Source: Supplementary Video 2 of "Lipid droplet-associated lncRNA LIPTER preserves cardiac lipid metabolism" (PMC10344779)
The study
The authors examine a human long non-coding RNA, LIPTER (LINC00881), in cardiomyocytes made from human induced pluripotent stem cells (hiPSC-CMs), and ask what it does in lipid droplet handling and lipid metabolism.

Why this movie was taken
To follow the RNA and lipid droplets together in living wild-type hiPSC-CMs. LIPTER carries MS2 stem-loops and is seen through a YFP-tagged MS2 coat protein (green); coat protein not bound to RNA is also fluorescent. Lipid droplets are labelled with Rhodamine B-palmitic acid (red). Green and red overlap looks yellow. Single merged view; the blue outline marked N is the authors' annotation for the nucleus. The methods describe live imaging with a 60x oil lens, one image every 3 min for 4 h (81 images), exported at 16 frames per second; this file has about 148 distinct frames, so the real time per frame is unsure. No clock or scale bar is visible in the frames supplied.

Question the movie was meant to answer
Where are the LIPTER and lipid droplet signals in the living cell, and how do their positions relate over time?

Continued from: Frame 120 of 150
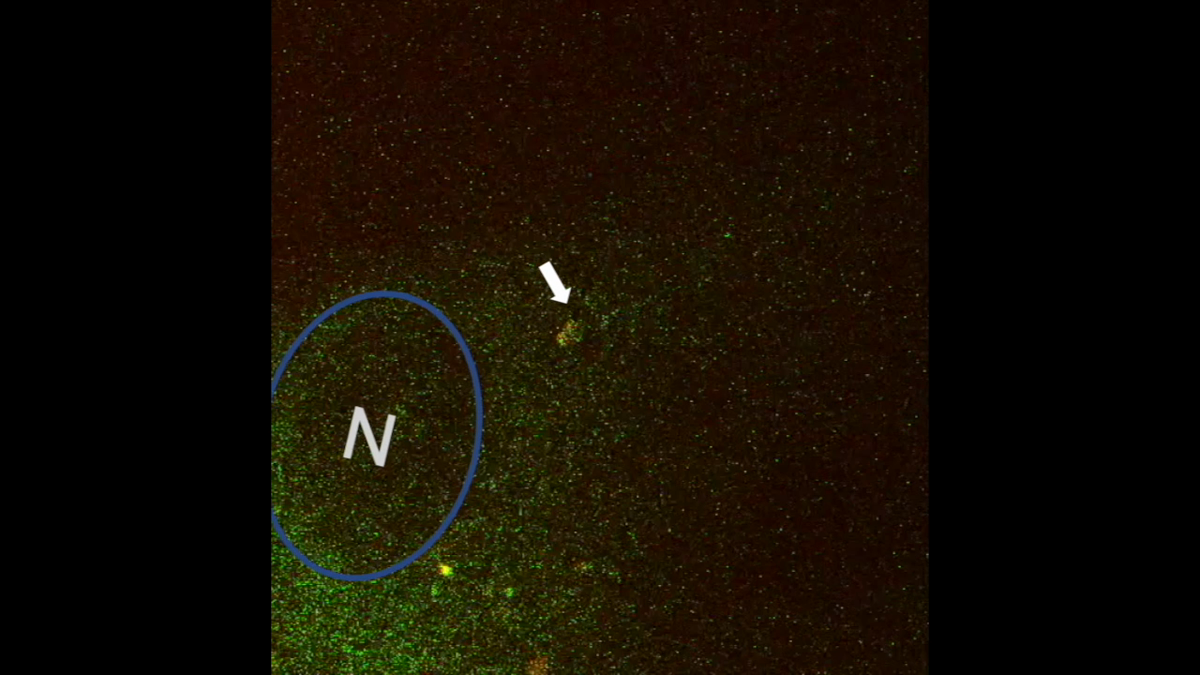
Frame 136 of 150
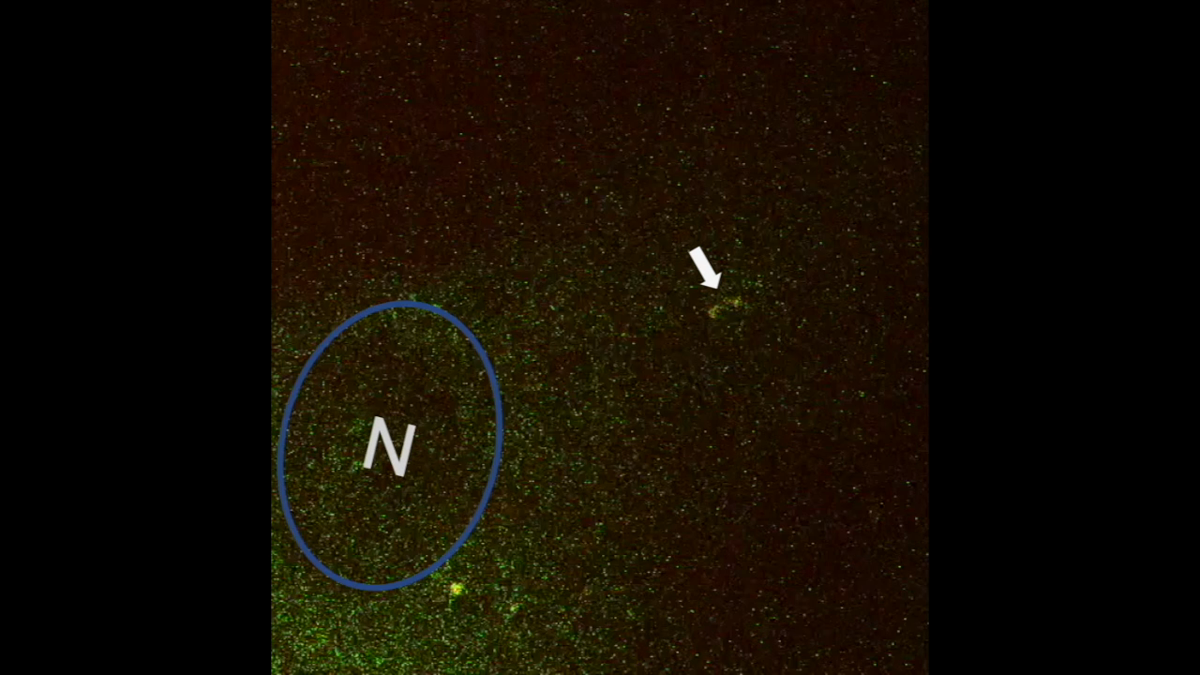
The arrowed cluster makes a sustained run toward the cell periphery and speeds up. After two small outward steps, it makes two about four times larger, each over a quarter of a nuclear width. The nuclear outline and brightest droplet move far less, so the cluster clearly leaves the nucleus, resolving the doubt in my last note. Directed transport along microtubules or by actomyosin, or pulling by extending cytoplasm, could drive this. Reviews report that LIPTER binds droplet phospholipids and the non-muscle myosin MYH10 (PMC12346853, PMC13605834), but no motor is visible here. If exposures are 3 min apart and the nucleus is of ordinary size, the net speed is probably only tens of nanometres per second, well below the fastest droplet runs in hepatoma cells, over 180 nm/s (PMC3815211), so pauses or a slow carrier are likely.

The cluster first shows lipid-rich compact signal, then stretches roughly along its path into two parts, as if pulled or turning, with a mixed outer part. Finally both parts, though dimmer, carry coat protein and lipid. This joint long-distance movement is the best support so far for LIPTER travelling with droplets, though it does not show that LIPTER causes transport.

A coat-protein-only spot shows farther out in just one of the four exposures, so it cannot be tracked or compared with the cluster. The distant pair leaves the field.

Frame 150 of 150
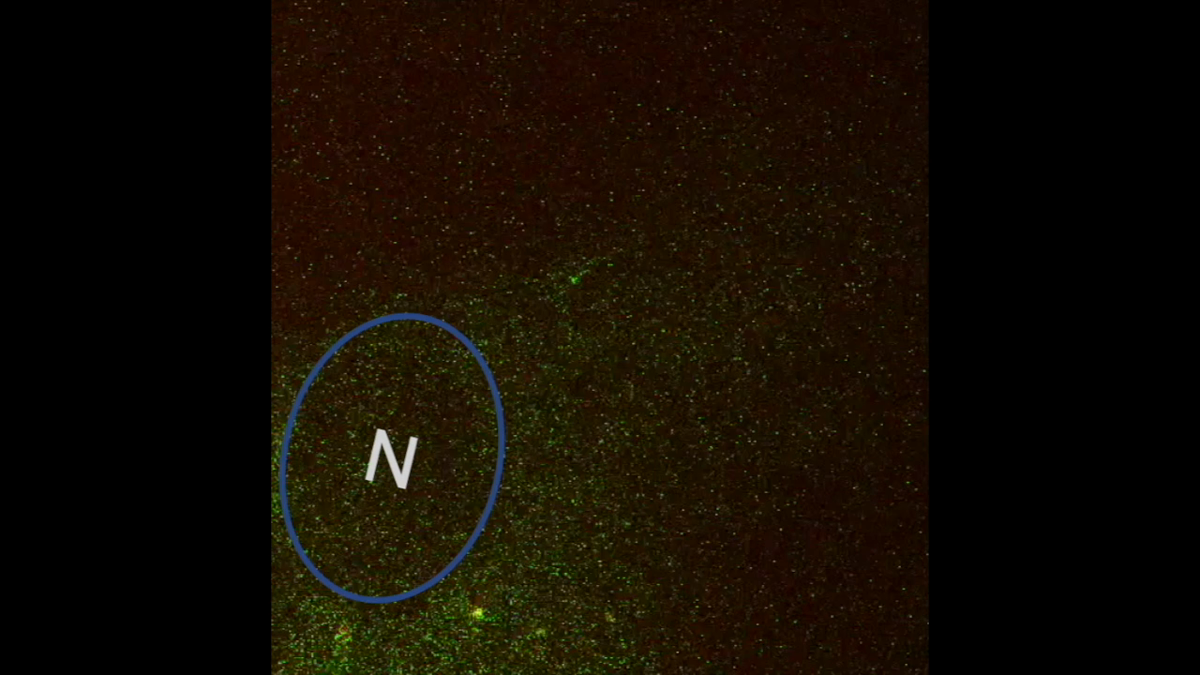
The outward run of the arrowed cluster slows and then passes out of view. Of three new exposures, the first shows its two parts, both faintly mixed, making a step less than half as long as the last two. A barely visible remnant follows, then nothing clear. Droplets turning out of focus, with bleaching, fits better than lipid consumption or LIPTER release, because the brightest droplet keeps both signals.

That droplet and the weaker spots near it drift together away from the nucleus, farther than the outline moves, so they are probably carried by flowing or stretching cytoplasm.

A streak of coat protein without clear lipid appears beside the nucleus and moves outward by nearly a fifth of a nuclear width per exposure, roughly along the margin of the haze. It could be LIPTER particles being transported, coat-protein aggregate, or cytoplasm at a moving cell edge. Coat protein thus accompanies some droplets persistently, but outward movement is not exclusive to lipid-bearing structures.

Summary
Cardiomyocytes store unburned fatty acid in lipid droplets, which in other cells travel on the cytoskeleton and deliver fuel to mitochondria (PMC4446796). Here, coat protein marks LIPTER plus an unbound haze, and labelled palmitate marks droplets and possibly membranes. Real time is unsure: there are 30 exposure changes, roughly 90 min if each is 3 min.

Through frame 15 one exposure is held. In frames 16–66, perinuclear droplets make short, partly independent moves over a shared drift; the arrowed cluster appears to turn, and two droplets slide along the nuclear border and come close without visibly fusing. The nucleus itself draws back by about a third of its width up to frame 86, then moves outward by about 0.4 of its width by frame 136, carrying nearby cytoplasm with it. In frames 86–120, the cluster and the brightest droplet separate, through local transport or uneven stretching. In frames 120–136, the cluster runs toward the periphery far beyond the nucleus's own shift, carrying both signals, then fades from view by frame 150, probably through focus loss and bleaching. The brightest droplet keeps both signals to the end. Microtubule motors, actomyosin or cytoplasmic flow could drive the run. Reviews report that LIPTER binds droplet phospholipids and the myosin MYH10 (PMC12346853, PMC13605834), which this movie does not label.

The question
The movie answers this partly. Coat protein is mainly cytoplasmic, densest at one end of the nucleus, and also concentrates in spots. Lipid forms discrete perinuclear spots, most carrying some coat protein. The brightest droplet keeps both signals from frame 1 to 150, and the arrowed cluster keeps both through uneven moves (frames 44–66) and its outward run (120–136). This supports persistent association at some droplets. It is incomplete: the distant pair's lipid-rich and mixed members stay distinct (frames 1, 23, 44, 86), and some coat-protein spots lack clear lipid (23, 86, 150). That similarly lipid-bright neighbours differ several-fold in coat protein makes lipid bleed-through alone an unlikely source. From frame 20, lipid sits about a hundredth of a nuclear width to one side of coat protein at most spots, in a shared direction, so it is probably a channel shift rather than LIPTER on one face. Binding is not shown, because unbound coat protein, aggregates and resolution remain concerns, and no control is shown; the companion fixed-cell video shows overlap too, but no control. Nor does the movie test whether LIPTER causes transport.

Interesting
Neighbouring droplets differ in coat-protein share, as in the distant pair (frames 1–86). LIPTER might prefer droplets of a certain age, size or protein coat. I am moderately sure of the difference, but not of its cause. Single-molecule RNA FISH with a neutral-lipid dye and droplet-coat proteins would test this.

One coat-protein particle without clear lipid can be followed from frame 20 to 109. It stays near the nucleus until frame 82, then moves outward by about one nuclear width, before the cluster makes its own run in a similar direction. A streak of coat protein goes the same way at the end (141–150). It could be a LIPTER particle travelling off droplets, or an aggregate in a shared flow. I am confident of the track and unsure of its identity. Cells expressing coat protein with stem-loop-free LIPTER, combined with FISH and faster volumetric imaging, would separate these.

The arrowed cluster lingers near the nucleus, then speeds outward (frames 120–136) while the brightest droplet and nucleus move far less. A switch from tethering to transport could explain this, but so could local cytoplasmic stretching, since lipid-free coat protein moves the same way. I am confident of the movement and unsure of its mechanism. Tracking droplets with microtubules, actin, MYH10 and mitochondria, with and without motor inhibition or LIPTER, would test both.

